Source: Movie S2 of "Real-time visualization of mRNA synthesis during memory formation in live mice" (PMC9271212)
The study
The authors use mice in which endogenous Arc mRNA, an activity-related transcript, is tagged with GFP (PCP×PBS mice). They image Arc transcription sites in live brain, and in some mice also record calcium activity, to relate the two during memory tasks.

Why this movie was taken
It is an example of the calcium recordings. An awake, head-fixed, water-restricted mouse runs on a trackball along a virtual linear track while hippocampal CA1 is imaged by two-photon microscopy through a hippocampal window. Neurons express the red calcium indicator jRGECO1a from an AAV (synapsin promoter, nuclear export signal; brighter when calcium rises), apparently shown here in grey. Single panel. Orange-red contours mark Arc++ neurons, those with Arc transcription after navigation on both day 1 and day 2. The day and context shown are not stated. Recorded at 30 frames per second, played at 16 times real speed; the printed clock (apparently min:s) runs from 00:00 to 06:13. Stated field 256 × 256 µm, but the frame is not square, so scale is uncertain; no scale bar.

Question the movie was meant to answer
How does calcium signal vary over time in CA1 neurons, outlined and not outlined, during navigation?

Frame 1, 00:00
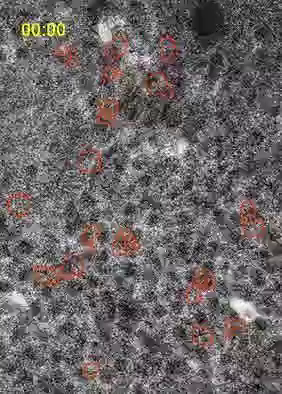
The neurons here belong to the CA1 pyramidal layer, a sheet of closely packed somata in which a small, changing subset fires at any moment. In CA1 generally, many pyramidal cells act as place cells, bursting when the animal crosses a particular stretch of track. Each burst opens voltage-gated calcium channels and NMDA receptors; the calcium entering the cytoplasm binds jRGECO1a, which brightens within tens of milliseconds and, in mouse visual cortex, loses half its signal in about 0.4 s (PMC4846379). The same calcium can drive kinase signalling to the nucleus and switch on Arc, whose product reshapes synapses over minutes to hours. The contours mark about twenty Arc++ neurons that transcribed Arc on both days; they report that history, not present firing. The recording can therefore ask whether these cells' calcium activity differs from their neighbours' during running.

At the start, activity looks sparse: only a few cell-sized bodies stand well above the grainy background. This first frame is heavily compressed and nothing yet shows that the contours sit on their cells, so the bright bodies cannot be assigned to Arc++ or unmarked neurons. One frame cannot separate a calcium transient from strong indicator expression; only subsequent fading would favour a transient.

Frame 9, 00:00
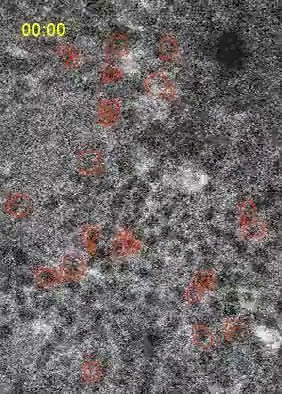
The brain image has shifted relative to the contours, and no cell has clearly begun or ended a calcium transient. The bright somata and the dark, probably vascular, gap near the top keep their arrangement but move together by nearly two soma diameters, a shared displacement that firing cannot produce. In awake mice, running, postural changes and licking commonly move the brain like this; behaviour is not shown here, and a change in image alignment could contribute, so the cause is a guess.

The Arc++ contours did not move with the tissue, so they cannot match the same cells in both frames. The pale signal now inside one upper contour is therefore not evidence that an Arc++ neuron fired.

The brightest somata persist, but within the same clock second, a slowly decaying transient and strong indicator expression remain equally possible.

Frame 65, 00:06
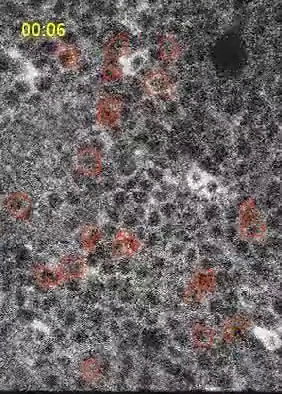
Individual CA1 neurons now show distinct calcium episodes, beginning at different times rather than as one layer-wide wave. With the tissue steadier, many somata appear as rings around dark nuclei, because the export signal keeps jRGECO1a in the cytoplasm. An unmarked cell to the left of an Arc++ neuron brightened at about 3 s and faded over the next two to three seconds, probably reporting a short spike burst. Near the centre, one unmarked ring-shaped soma stays steadily bright; its immediate neighbour flares at 5-6 s while the first does not change. Adjacency does not establish coupling. At 6 s another unmarked patch brightens near the upper-left Arc++ cell.

The brightest soma near the lower edge barely changes and lacks a clear dark nucleus, favouring strong expression or compromised health over a single transient. Inside the central Arc++ group, a soma-sized patch rises at about 2-4 s, a plausible short burst in a marked cell, although the crowded overlay blurs which one.

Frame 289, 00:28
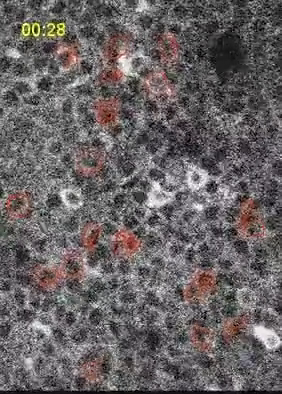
CA1 activity is still sparse and cell-specific, and one neuron now appears to fire repeatedly. A central unmarked soma is bright at 14 s, weaker at 17 s, bright at 21 s, weak at 25 s and bright again at 28 s, while the layer around it changes little, so its calcium probably rises with recurring spike bursts. Repeated passes through a place field or internally driven bursting could explain this; without track position, the cause is not established.

Another unmarked neuron, toward the left, brightens at about 27 s as a crisp ring, with indicator still excluded from its nucleus. The ring-shaped neuron right of centre stays bright throughout, while its neighbour fades between about 8 and 14 s. That persistence suggests sustained firing or a high baseline.

The Arc++ neuron beside the bright upper soma also becomes active. Signal rises inside its contour at 17 s and stays raised to 28 s. It first spills past the contour, so a neighbour or process may contribute, but it is too large and sustained to dismiss. Conspicuous calcium signals here are therefore not confined to unmarked cells.

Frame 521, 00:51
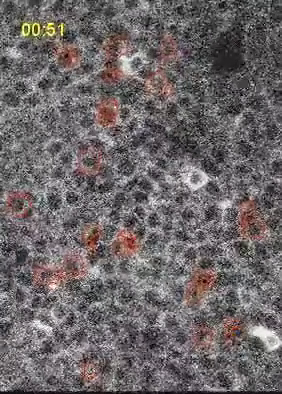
Arc++ neurons now show clear calcium episodes while two unmarked neurons wind down. In the Arc++ cell beside the bright upper soma, jRGECO1a signal forms a ring within the contour at 29-31 s, fades, and forms a ring again at 42-43 s. That soma shape fits recurring spike bursts in the marked cell better than spillover. The lowest Arc++ cell fills with signal at 45-47 s and then dims, probably a short burst.

The two unmarked neurons that were firing at 28 s weaken unevenly. The left ring is much dimmer by 33 s, rises again briefly at 35-36 s and fades by 43 s; the central soma drops by 33 s, recovers weakly at 37-40 s and is then lost. jRGECO1a normally decays in under a second once spiking stops, so these are probably successive smaller bursts, perhaps as the mouse left their place fields; its position is not shown.

The ring-shaped neuron right of centre stays bright, now for tens of seconds, which makes a high baseline from strong expression likelier than one prolonged burst. Signal that flares beside a lower-right Arc++ contour at 48-51 s lies outside it and belongs to an unmarked neighbour.

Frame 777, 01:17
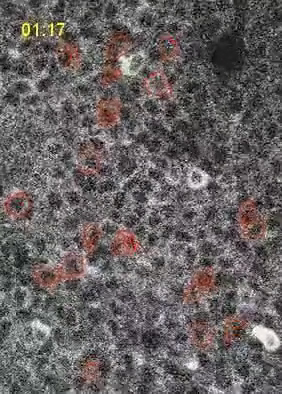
CA1 activity in this patch stays brief and scattered, and several Arc++ neurons take part. The upper cell of the right-edge Arc++ pair brightens at 54-55 s, the right-hand part of the central Arc++ group forms a partial ring at 57 s and again at 67-68 s, and the lowest Arc++ cell fills at 62-63 s and at 70-74 s. Each signal lies inside its contour and fades within seconds, so short spike bursts in marked cells are likely; in the lowest cell, with its earlier episode, they recur.

Unmarked neurons take similar turns. At 56 s one beside an upper Arc++ contour lights up as a small ring around its dark nucleus, then is gone by 60 s. A spot near the lower middle is bright at 68-70 s. A compact body near the lower edge brightens at 67 s, clears by 72 s and is bright again at 77 s. A place code could recruit cells one at a time like this, but position is not shown.

The ring right of centre remains bright, further supporting a high baseline. A darker core at one end of the very bright lower-right body weakens my earlier suggestion of compromised health.

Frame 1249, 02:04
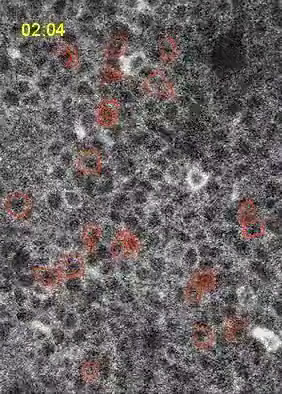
Different CA1 neurons keep taking brief turns at raised calcium, while the layer as a whole stays quiet. Two Arc++ cells repeat earlier episodes: the upper cell of the right-edge pair brightens at 81-82 s, much as at 54 s, and the lowest Arc++ cell fills again at 90-93 s. Both signals stay inside their contours, so recurring bursts in these marked neurons are likely.

The compact unmarked body near the lower edge peaks twice, at 77-78 and 81-82 s, then fades by about 85 s. Another unmarked neuron in that region stands out as a ring at 116 s and is faint by 124 s, so its calcium rise was probably a short burst. By 124 s two slender bright bodies have appeared between upper-left Arc++ neurons, and an unmarked ring is visible to the right of the leftmost one. A ring near the lower-right Arc++ cells, by contrast, is discernible from 109 s onward, suggesting repeated firing or a raised baseline.

A patch at the upper rim of the leftmost Arc++ contour flickers on and off, including at 95-98, 109 and 117-119 s. Its small size and edge position favour a neighbour or process over that cell.

The brightest lower-right body repeatedly shows a dark core, consistent with indicator excluded from its nucleus, so strong expression explains it better than compromised health.

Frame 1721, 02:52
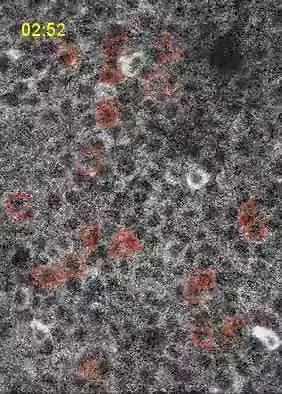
Single CA1 neurons still enter and leave high-calcium states independently, and three Arc++ cells give unmistakable examples. The left cell of the central Arc++ group becomes a bright jRGECO1a ring at 129-130 s. The upper cell of the lower-right Arc++ pair is a crisp ring around its dark nucleus at 141-144 s, and the upper-left Arc++ cell forms a ring at 169-171 s. Each soma-shaped signal fits its contour and clears within a few seconds, as expected of a spike burst in the marked cell.

Unmarked neurons do the same. A soma between two upper Arc++ neurons is a crisp ring from about 139 s to 143 s, about as bright as the persistent ring right of centre, yet indistinct at 132 s and 148 s. Another soma near the top edge is also bright at 140 s but not at 148 s; shared timing in two cells does not establish a connection. From 170 s a soma lights up between two other upper Arc++ neurons and is still raised at 172 s.

The two slender bodies and left ring seen at 124 s had faded by 132 s, fitting short episodes. The pale partial ring within the upper Arc++ contour to the right does not change across this interval, so it is resting indicator rather than a calcium rise.

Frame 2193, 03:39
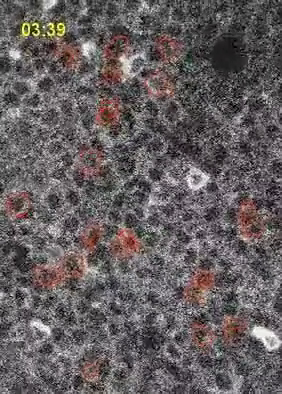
An Arc++ neuron that was active earlier fires again. In the upper cell of the lower-right Arc++ pair, jRGECO1a signal forms a bright ring around a dark nucleus at 194-196 s and has largely faded by 197-199 s, repeating the ring it showed at 141-144 s. That soma-shaped rise, absent at 187 s, fits recurring spike bursts in the marked cell better than spillover from a neighbour. Two other marked sites are less certain. A bright soma-sized signal at 205-207 s straddles the lower rim of the Arc++ contour below the upper-left column, so a neighbour could produce it. At the upper edge of the right-hand central Arc++ cluster, signal rises at 209-211 s.

Unmarked neurons also take brief turns. The soma between upper Arc++ cells, which had nearly cleared by 177 s, is bright again at 180-183 s and gone by 187 s. A ring beside the dark, probably vascular gap appears only at 187 s, and a body beside the upper-left Arc++ cell is bright at 206-211 s and again from 217 s. Calcium activity thus occurs in both groups, without a visible shared event.

The partial ring in the upper-right Arc++ contour remains steady through 219 s, as expected of baseline fluorescence.

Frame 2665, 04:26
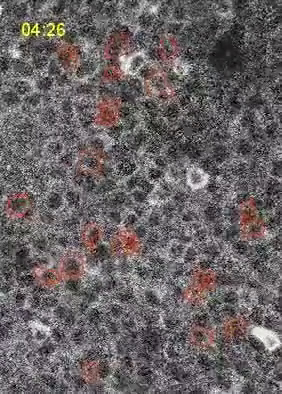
CA1 neurons keep taking brief, separate turns at raised calcium, and four Arc++ sites now join in. The uppermost right-hand Arc++ cell fills with jRGECO1a signal at 228-229 s. Signal at the upper edge of the right-hand central cluster rises twice, at 226-228 s and 235-238 s, as it had at 209 s; recurring bursts in a marked neuron are likely, though its edge-weighted shape could include a neighbour. The outer cell of the lower-left Arc++ pair holds high calcium from 243 to 250 s and rises again at 254-255 s and 261-266 s. The lower cell of the right-edge pair forms a ring at 245-250 s, overlapping the first of these. Such overlap could come from overlapping place fields, shared input or chance.

The clearest unmarked event is toward the lower left. A cell usually seen as a dim crescent swells at 239 s into a bright soma with a dark nucleus, an adjacent body lights up from 246 s, and both have subsided by 258 s. The crescent probably reflects resting indicator, with a burst added on top. Beside the persistent ring, a neighbour brightens only at 233-237 s; by 266 s an unmarked soma is bright between two upper-right Arc++ cells.

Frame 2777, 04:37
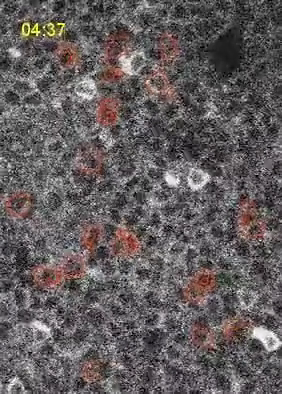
Several Arc++ neurons now show calcium rises within a few seconds of each other, the densest run of marked-cell activity so far. The lower cell of the right-edge pair forms a jRGECO1a ring from about 270 to 273 s, the outer cell of the lower-left pair brightens at 272 s, and the upper cell of the lower-right pair, the one active at 142 and 195 s, becomes a crisp ring at 273 s. Most of the signal has cleared by 275 s, with a weak remnant in the lower-left cell. Soma-shaped rings in the first and third make spike bursts likely; the second is patchier but repeats the same cell's rises at 243 and 262 s, which supports a burst there too.

Unmarked neurons follow. The persistent ring's neighbour lights up abruptly at 275 s, when a ring also appears between upper-left Arc++ cells; both remain at 277 s, joined by a ring near the lower-left corner. The soma bright at 266 s had faded by about 268-269 s.

Successive place fields during a run could stagger bursts this way, but so could chance or a shared change in network state; one episode without position cannot tell.

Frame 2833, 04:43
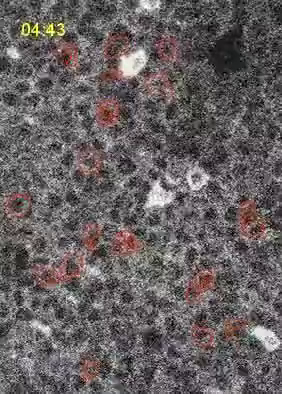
Calcium activity passes to other unmarked CA1 neurons while the previous set winds down. Between the upper Arc++ contours, one soma climbs from its resting ring at 277 s to a very bright, filled body by 280-281 s and is still strongly raised at 283 s. A rise built and held over seconds suggests repeated spike bursts adding calcium faster than pumps clear it. The hidden nucleus more likely reflects display saturation or out-of-focus light than indicator entering it.

The ring between upper-left Arc++ cells and the persistent ring's neighbour both dim gradually from about 277-279 s, slower than jRGECO1a alone usually decays, so their firing probably tapered. The lower-left corner ring is gone by 278 s. A soma at the top edge brightens by 281 s. Below the persistent ring, the central neuron that burst repeatedly at 14-40 s lights up strongly again at 283 s, as a returning place-field pass might produce; position is not shown.

Arc++ neurons are quieter than at 270-273 s: pale signal in the upper cell of the lower-right pair at 282 s is only a weak candidate. The cluster of marked-cell activity was not sustained.

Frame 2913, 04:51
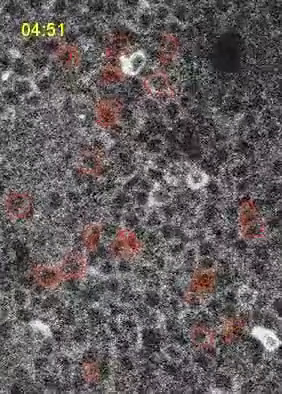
The CA1 neurons active at 283 s are clearing their calcium, each at its own pace. The central unmarked soma below the persistent ring is still strong at 284 s, shrinks through 285 s and is a faint remnant from 287 s; the top-edge soma is also fading by 287 s. The soma between upper Arc++ cells declines more slowly, losing about half its rise in some five seconds, and its dark nucleus reappears by 288-291 s. This supports my reading that saturation or out-of-focus light hid the nucleus, rather than indicator entering it. Its slow decline probably reflects tapering firing after a prolonged burst, since jRGECO1a alone usually decays faster.

The lowest Arc++ cell brightens inside its contour at 284 s and is quiet by 285 s. It rose more strongly at 45, 62, 72 and 91 s, so this is probably another, smaller burst in a repeatedly active marked neuron. An unmarked body in the lower part of the field lights up at 288 s and is still partly raised at 291 s, so brief recruitment continues as the previous set subsides.

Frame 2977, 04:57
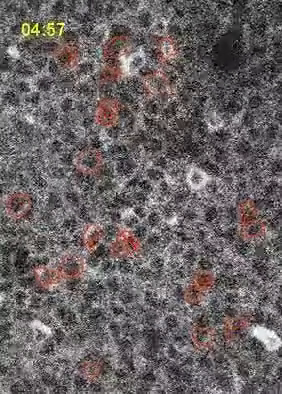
At least one Arc++ neuron gains signal at the end of this interval, after brief tissue movement has settled. At 297 s, jRGECO1a signal fills the uppermost right-hand Arc++ contour, and a weaker partial ring appears in the left cell of the central group; neither was evident at 295 s. The first repeats that cell's filled appearance at 228 s, so a spike burst is likely; the second could be a small burst. Unmarked neurons also change: a ring above the central group peaks at 296-297 s, and another appears below the vascular gap at 297 s. The brightest lower-right body loses its dark core then, so a slight change of plane may contribute, but the layer's overall pattern matches its usual appearance and the persistent ring stays sharp.

The layer is most blurred at 291-294 s, which points to a short movement. A curved body beside the lower-left crescent appears for one instant at 293 s during it, so it cannot be read safely as a calcium rise.

The soma between upper Arc++ cells returns to near its resting ring by about 295 s, ending its long decline.

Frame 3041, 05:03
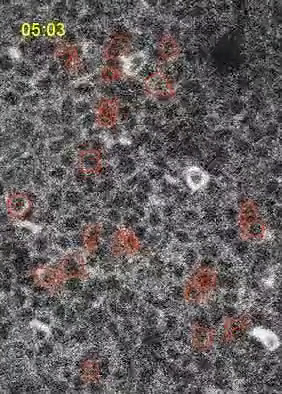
Calcium activity passes to further Arc++ neurons, again as separate, brief episodes. At 303 s the leftmost Arc++ cell forms a bright jRGECO1a ring around its dark nucleus. Earlier signal there lay only on its rim, so this soma-shaped rise is its first convincing sign of a spike burst. An unmarked elongated body just below it brightened at 300-301 s and is still visible; that neighbour could explain edge signal, but not a complete ring. In the lower-right pair, pale signal fills the lower Arc++ cell at 298-299 s and is gone by 301 s, probably a short burst. The outer lower-left cell brightens again at 301-303 s; the signal is uneven, but repeats the pattern of its earlier episodes, so another burst is likely.

Unmarked neurons also take turns: a ring just beyond the lower-right pair appears at about 300-301 s and fades by 303 s. The brightest lower-right body's dark core changes over these seconds, so a slight plane shift may contribute. The two Arc++ rises seen at 297 s have faded, which fits short transients.

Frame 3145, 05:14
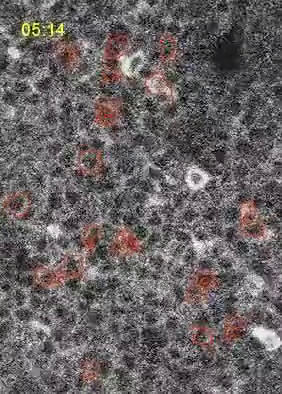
An Arc++ neuron now produces the strongest calcium episode seen in the marked group. The right-hand upper cell, a faint ring at 303 s, is filled with bright jRGECO1a signal by 305 s, dips slightly at 308 s, peaks again at 309-310 s and falls back toward a pale partial ring by 314 s. That hold far outlasts one transient, so repeated bursts probably kept calcium entering faster than it was cleared; a place field occupied for seconds could drive this. The weak ring seen there earlier was its resting baseline.

The leftmost Arc++ cell follows nearly the same course: bright at 305 s, weaker at 307 s, bright again at 309 s and fading by 312 s, fitting at least two bursts. The two cells lie far apart, so overlapping place fields or chance explains this more readily than local spread. The outer lower-left Arc++ cell also rises at 310-314 s.

An unmarked lower-middle soma brightens at 307-309 s and fades by about 312 s. The soma between upper Arc++ cells has returned to its resting ring, with at most a small rise at 309 s. At 314 s the upper cell of the right-edge Arc++ pair brightens in the same crescent shape as at 54 and 81 s, so a burst is likely there; other new pale patches are less certain, because the brightest lower-right body again loses its dark core.

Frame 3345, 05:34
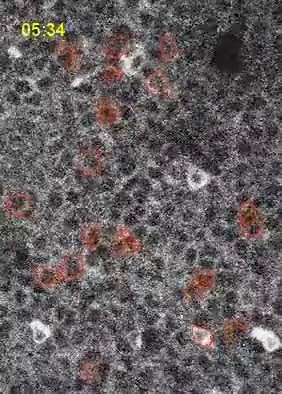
An Arc++ neuron near the lower right now fires in at least two separate episodes. The left of the two marked cells beside the brightest lower-right body fills with jRGECO1a signal at 322-324 s, subsides by 327-331 s and is strongly bright again at 334 s. Calcium was evidently cleared between rises, so recurring spike bursts fit better than a fixed high baseline. In between, the left cell of the central Arc++ group becomes a bright ring at 328-330 s, much as it did at 129 s. The outer lower-left Arc++ cell also brightens at 324-326 s and is quiet by about 328 s, although one overlap does not show shared drive.

The unmarked lower-left crescent opens into a bright ring at 334 s. It did much the same, more strongly, at 239-250 s, supporting bursts on top of resting indicator. A slender body between upper-left Arc++ cells appears at 334 s.

The right-hand upper Arc++ cell has settled to a faint ring, so its long episode is over. The doubtful pale patches from 314 s mostly faded by 317-321 s, which fits short transients or a brief plane shift.

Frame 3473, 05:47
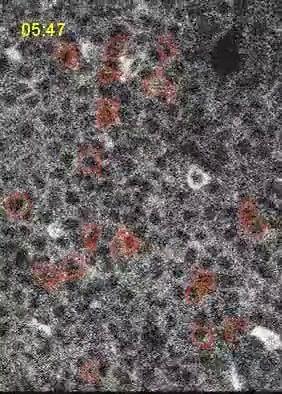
The two bursting CA1 neurons from 334 s clear their calcium, the unmarked one first. The lower-left cell shrinks from a full ring back to its dim crescent by about 339 s, again showing a burst on top of resting indicator. In the Arc++ cell near the brightest lower-right body, jRGECO1a signal is still strong at 336-338 s, then drops and is close to background by 343 s. Its hold over several seconds suggests continued firing, and its slow tail suggests tapering rather than an abrupt stop. Their shared start could reflect overlapping place fields or chance.

Other Arc++ cells add only a weak patch in the outer lower-left cell at 338 s and an edge spot on the right-hand pair at 340 s.

After this lull, unmarked cells brighten at 345-347 s: a soma left of the central Arc++ group and one beside the upper-left Arc++ cell, where a body also lit at 219 s. Near the lower edge a slender, process-like body also brightens from about 345 s. It keeps its place while the tissue around it stays aligned, so a calcium rise in a process, perhaps a dendrite, fits better than movement.

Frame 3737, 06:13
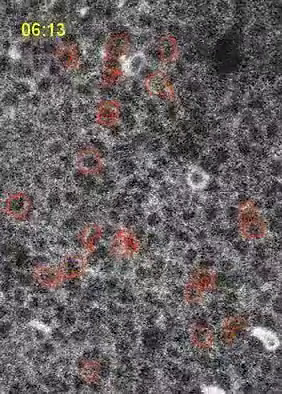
CA1 ends the recording as it began, with brief activity in scattered neurons, and Arc++ cells still take part. The marked cell near the brightest lower-right body fires a third time, filling with jRGECO1a signal at 352-353 s and clearing by 355 s. At 358 s the upper cell of the lower-right Arc++ pair shows its crisp ring again, and part of the central group brightens at the same moment; each lasts about a second.

The unmarked soma left of the central Arc++ group is lost by 350 s and does not return; a different soma, below the leftmost Arc++ cell, brightens at 364-366 s. The lower-left crescent shows its ring outline more clearly at 360 s without becoming brighter overall, so this is not a clear further burst. Between the upper-left Arc++ cells, one unmarked body recurs at 353, 356-358 and 362-364 s, with a neighbour at about 351 s, fitting repeated bursts.

The slender body from 347 s fades by about 350 s, as a short calcium rise would.

Overall, Arc++ neurons fired in separate, often repeated episodes from early in the recording, as unmarked cells did. The most persistently bright cells were unmarked, but constant brightness need not mean more firing. Rises in the outlined cells recurred often enough that a difference in event rate is plausible; place coding cannot be judged without position.

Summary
CA1 pyramidal neurons generally fire sparsely, many of them at particular places. Spike bursts admit calcium, which brightens jRGECO1a in the cytoplasm around the dark nucleus; related signalling can switch on Arc. After an early image shift (00:00), cells took brief, separate turns while most of the layer stayed quiet. A central unmarked neuron rose repeatedly at 14-40 s and again at 283 s. Arc++ cells were active from early on: one beside the bright upper soma at 17-31 and 42 s, the lowest at 45, 62, 72 and 91 s, the upper right-edge cell at 54 and 81 s, and clear rings at 129, 141-144 and 169-171 s. Three rose together at 270-273 s. An unmarked upper soma then held high calcium from 280 s and declined slowly. Two distant Arc++ cells stayed raised at about 304-312 s, and one near the lower right rose at 322, 334 and 352 s. An unmarked lower-left cell swelled at 239-250 and 334 s. A ring right of centre stayed bright throughout, probably from a high baseline. Position and behaviour are not shown.

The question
The movie answers this partly. Calcium varies cell by cell: brief rises, repeated episodes, some holds over several seconds and a few nearly constant cells. There is no layer-wide wave; new episodes are spread about as evenly as chance would give. Outlined and unmarked neurons show the same kinds of event. In a rough count from this compressed movie, 14 of 19 outlined sites showed at least one clear rise, against about 38% of 192 unmarked nuclei, with about 2.0 and 0.9 rises per site. That suggests Arc++ cells were more active here, before 190 s as well as after. It is one field in one mouse, cell outlines were approximate, and some unmarked nuclei may lie out of focus or express little indicator. Place coding cannot be judged without track position.

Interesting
1. Arc++ sites appear to rise about twice as often as others. Frequent firing could drive Arc, or Arc history could mark stably recruited cells. In a similar virtual task with the same indicator, CA1 cells with high Fos had greater calcium influx, mainly from longer transients rather than many more (PMC9452297). Confidence is moderate for this field. Raw traces from many mice, with position, would test it.

2. Two unmarked cells, the ring right of centre and the brightest lower-right body, stay bright throughout (00:06 to 06:13). Strong expression is likeliest; because synapsin also drives expression in interneurons, tonic interneuron firing is possible. I am confident of the persistence, not the cause. Interneuron immunostaining and targeted recording would test this.

3. Some signals decline over seconds: the upper soma lost half its rise in about 5 s (282-287 s), against about 0.4 s for jRGECO1a after a stimulus in visual cortex (PMC4846379). Tapering firing is probable, but slow calcium clearance or indicator buffering could contribute. Confidence is moderate. Raw 30 Hz traces with simultaneous electrophysiology would separate these.

4. Many Arc++ neurons lie in adjacent pairs, yet their spacing is not clearly tighter than random draws from this field, and adjacent marked cells show almost no shared timing. Dense packing is enough to explain the pairs. Another study likewise found no clustering of place fields among CA1 neighbours (PMC12933062). Confidence is low with some twenty cells; more fields would settle it.

